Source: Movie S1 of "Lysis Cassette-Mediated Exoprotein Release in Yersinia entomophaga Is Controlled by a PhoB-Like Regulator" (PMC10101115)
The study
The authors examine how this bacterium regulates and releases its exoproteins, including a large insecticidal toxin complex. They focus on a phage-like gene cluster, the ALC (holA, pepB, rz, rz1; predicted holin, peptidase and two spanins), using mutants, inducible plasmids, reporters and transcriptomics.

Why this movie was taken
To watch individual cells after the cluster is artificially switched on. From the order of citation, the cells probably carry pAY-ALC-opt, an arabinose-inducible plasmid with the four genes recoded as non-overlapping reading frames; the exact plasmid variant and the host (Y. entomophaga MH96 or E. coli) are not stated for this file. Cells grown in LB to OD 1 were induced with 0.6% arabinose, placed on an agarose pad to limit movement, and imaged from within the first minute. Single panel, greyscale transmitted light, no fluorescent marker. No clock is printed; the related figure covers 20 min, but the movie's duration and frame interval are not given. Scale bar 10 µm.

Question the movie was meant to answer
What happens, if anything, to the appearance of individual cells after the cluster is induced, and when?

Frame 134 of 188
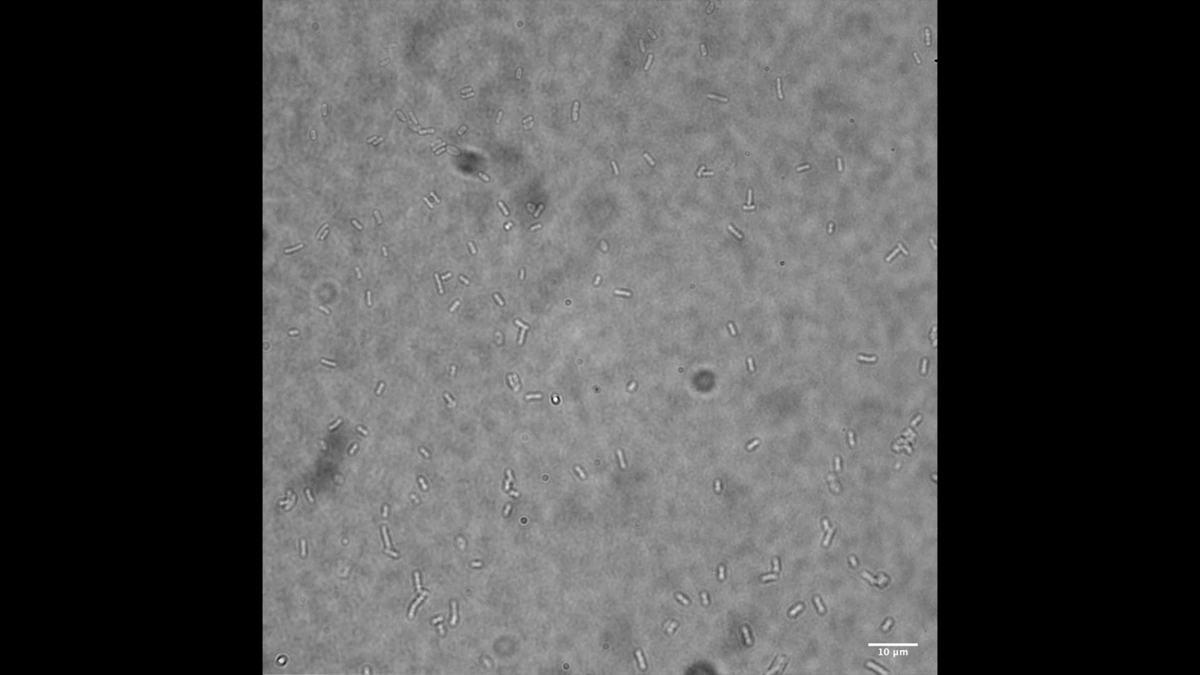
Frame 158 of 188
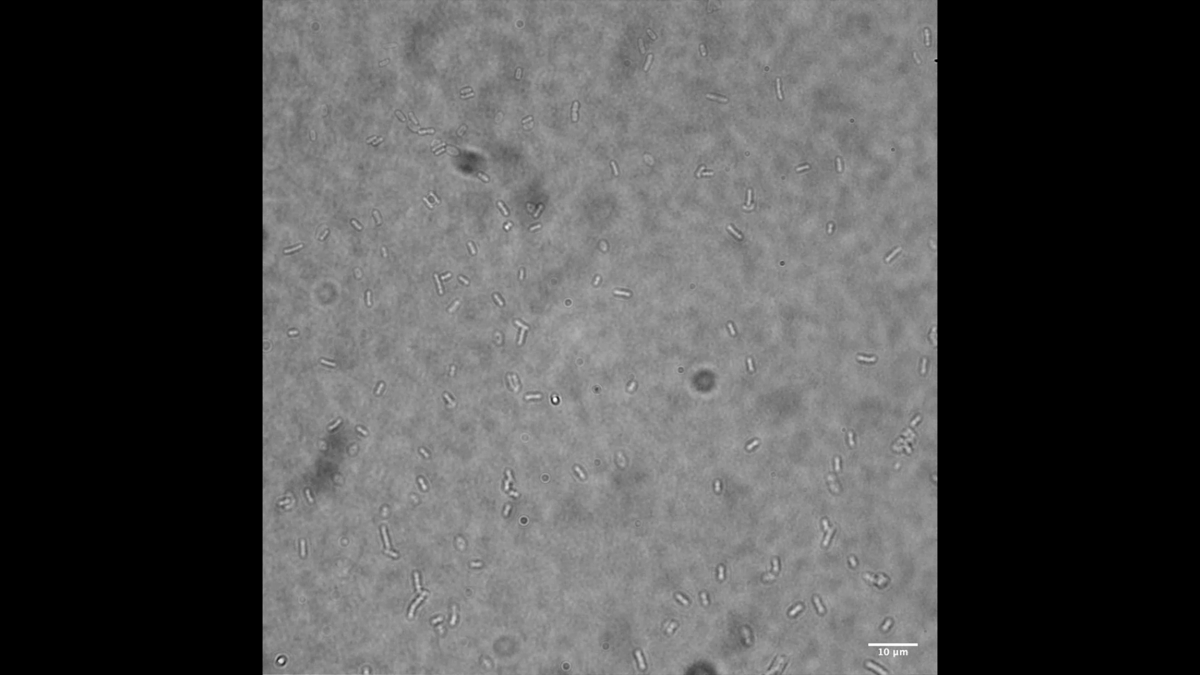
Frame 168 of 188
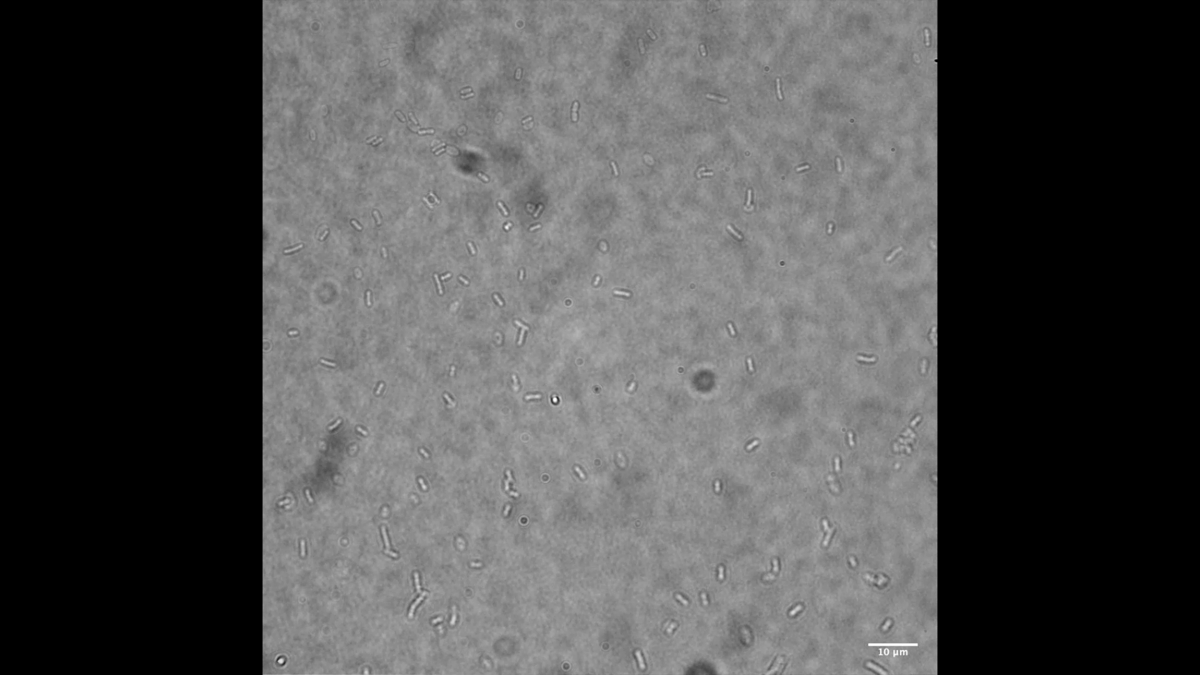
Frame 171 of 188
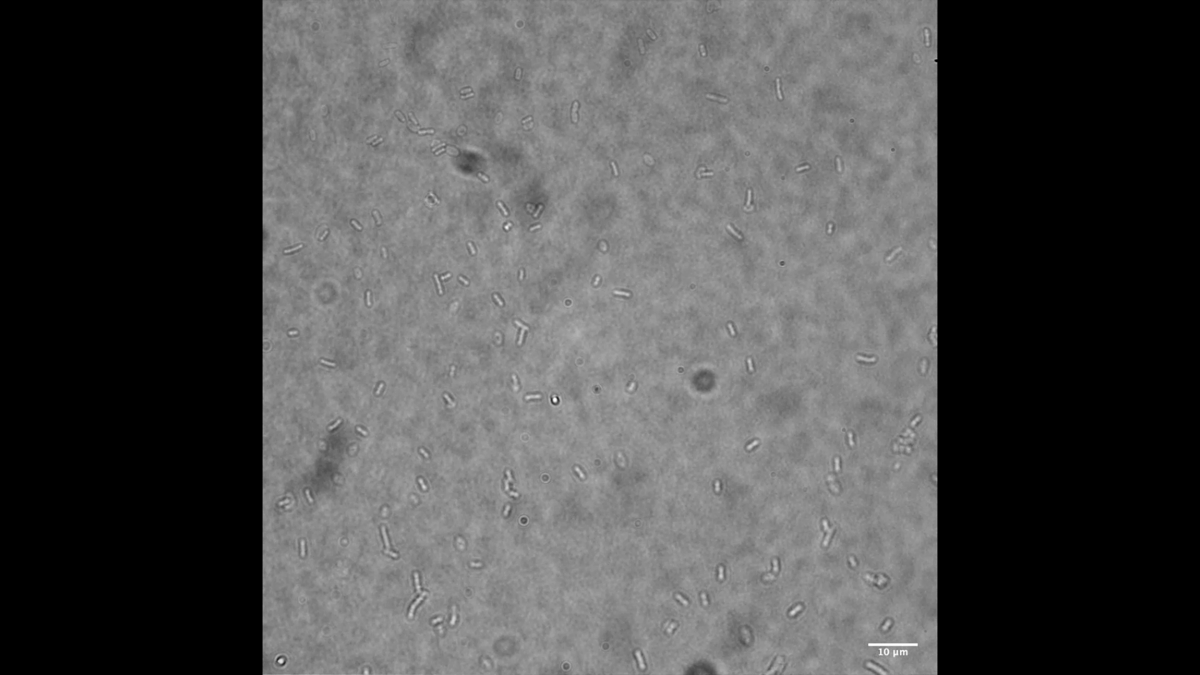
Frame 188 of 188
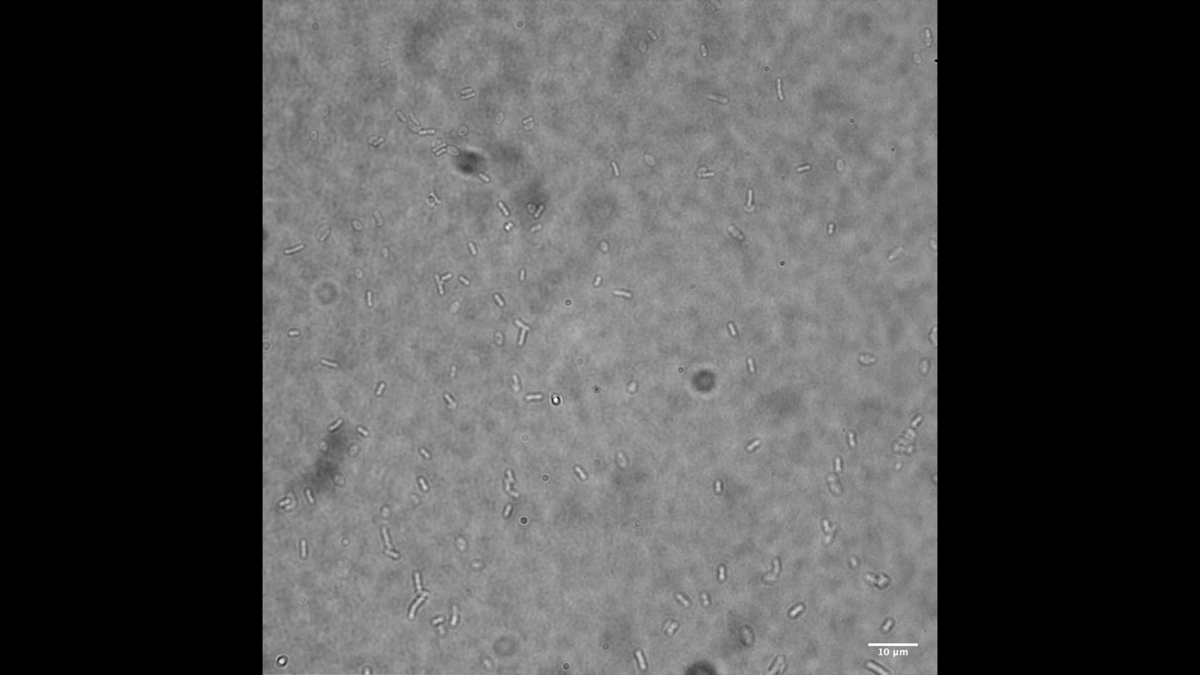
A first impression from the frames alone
Two endpoints in one induced population: lasting swollen ghosts, or one-frame disappearance with no swelling first. Seen: most failing rods pale and widen over several frames into ovals that then persist, while about ten (count from the notes) go from sharp rod to a faint trace or nothing in one frame, with no visible rounding. The partner of the vanished L-arm stays in place. Known: in phage systems spanins complete lysis by disrupting the outer membrane after the wall is cut, and without spanins wall-degraded cells can remain as swollen spheroplasts. Inference: in the vanishing cells spanin action may be almost simultaneous with wall loss, and in the majority late or failed, so the holin/peptidase-to-spanin balance would vary from cell to cell. That matters because persisting envelopes and complete disruption would release a large toxin complex very differently. The alternative is that some vanishing cells detached.

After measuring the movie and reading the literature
Dying bacteria either swell or suddenly vanish
After a phage-like lysis cluster is switched on, most failing bacteria in one movie pale and swell into lasting ovals while about ten all but vanish within one frame; similar one-frame losses occur in the only other movie, which lacks the spanin Rz1, so they cannot be read as a sign of spanin action.

No file permits the decisive test, a matched full-cluster and spanin-free comparison with envelope and cytoplasm dyes, so the cause of the two endpoints is untested.

The endpoints themselves are there. In Movie S1, cells stay put and mostly fail after about frame 100. Of 21 failing rods that are isolated and immobile, 17 end more than 1.25 times wider; 0 of 31 intact rods do. In 22 clean examples the contrast falls over 2-55 frames, and one oval persists for over 100 frames. Ten other losses, counted by eye, happen between consecutive frames. In the four that could be measured cleanly the rod had hardly widened, though most had dimmed. "Nothing left" is too strong: four of five clean cells tested keep a faint texture above background. The L arm dims at frame 152 and is absent at 153 while its partner stays.

Detachment is unlikely for most, since almost nothing moves in S1 while the same measure finds 35 objects per frame in S2, but it is not excluded for the L arm.

The spanin interpretation is not supported. Movie S2 lacks Rz1. If sudden loss needed prompt spanin action, it should be rare there. The detector flagged 28 of 90 failing isolated cells; about six were passing or moving objects, leaving about 22 of 90, against 3 of 21 with the full cluster (p about 0.4). The result shifts with threshold (p = 0.026 to 0.36), but in no setting is sudden loss significantly rarer without Rz1. Widening is less frequent without it (39 of 90 against 17 of 21, p = 0.003), opposite to the lambda expectation. Host, density and cell size are unmatched, so this shows no effect of Rz1; it only removes the argument from these movies. Bulk curves agree that lysis is rapid without either spanin.

A plain account is a weakened wall that either yields slowly and leaks or ruptures faster than one frame. The nearest paper opened, on T4 and T7, counts both routes in E. coli. Ghosts with a spanin checkpoint were proposed in this bacterium, and spanin-free cells vary. What remains new is the mixture under this induced cassette, with ovals that persist.

The source paper states rapid lysis and shows one unmarked swelling cell in Fig. 2C. Fig. 3 and supplementary Figs S3 and S5 add no endpoint data.

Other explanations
1. Spanins prompt in vanishing cells, late or failed in ovals (first reader). FOR: spanin mutants of lambda end as spheres; some Y. entomophaga cells without Rz/Rz1 become spheroplasts (20 of 80 altered). AGAINST: sudden loss is not rarer without Rz1 (about 22/90 against 3/21), and final widening is less frequent there (39/90 against 17/21, p = 0.003; still p = 0.001-0.006 when six doubtful S2 cells are removed). The ovals are pale, more like leaky ghosts than intact spheroplasts (inference). In the wild-type setting Rz1-sfGFP is in all stationary cells while HolA-sfGFP is in 15-44% (Fig. 3): known variation lies in the holin, though that is the native promoter, not this plasmid. Probability 0.12; unmatched hosts keep it open.

2. Detachment. FOR: the L arm and (73,259) leave no detectable trace; three losses come from touching groups. AGAINST: moving or transient objects are almost absent in S1 (0.018 per frame) while the same measure finds 35 per frame in S2; residue above background in 4 of 5 clean cells. 0.1 as the explanation of most losses; not excluded for the L arm, the first reader's main example.

3. Splice, focus or compression artefact. AGAINST: ten losses at nine different frames, neighbours unchanged; only global jump f183. 0.03.

4. One process sampled too slowly (swelling and rupture inside one frame). Cannot be tested without faster imaging; some dimming precedes loss. 0.1.

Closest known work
NEAREST, PMC8289217 (opened at passages): T4- or T7-infected E. coli lyse explosively either as rods (pole or mid-cell) or after rounding (T4 62/18/20% of 103; T7 5/5/90% of 118). Same: two routes in one population. Left as new here: the mixture with an induced toxin-release cassette in this movie, and ovals that persist to the end rather than burst.

PMC10865782 (opened at passages): lambda lysis usually sudden, leaving a rod ghost of low refractility; spanin mutants become spheres. Differs: there spheres follow spanin loss.

PMC10847048 (opened at passages): same bacterium and cassette; 95 of 105 full-cassette cells collapsed, and cells without Rz/Rz1 vary (20 of 80 altered cells spheroplasts). Differs: cryo-tomography of fixed stages, pH-triggered.

PMC10847046 (opened at passages): same bacterium; ghost cells before complete lysis, with spanins speculated to be the final checkpoint, close to the first reader's idea. Differs: ghosts as a stage; no counted alternative endpoint in the passages read.

PMC4834629 (abstract only): explosive lysis of a Pseudomonas subpopulation through a prophage endolysin.

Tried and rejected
A first segmentation merged cells with background and was replaced. A first width measurement used the last cell's geometry for all cells and is discarded; the corrected one gives ratio 1.00 for intact cells. Raw S2 steps include rocking and passing cells; even after a motion filter about six of 28 were false on viewing. Using all immobile objects instead of isolated ones gives 7/50 against 54/184 at threshold 0.3 (p = 0.03), not used because touching and passing cells inflate it. Correlation of the residue with the earlier rod was high in all 7 traces tested (0.57-0.85), but both windows contain the same fixed background, so only the texture test is relied on. A large round body present from frame 1 that is lost at about f65 was excluded.

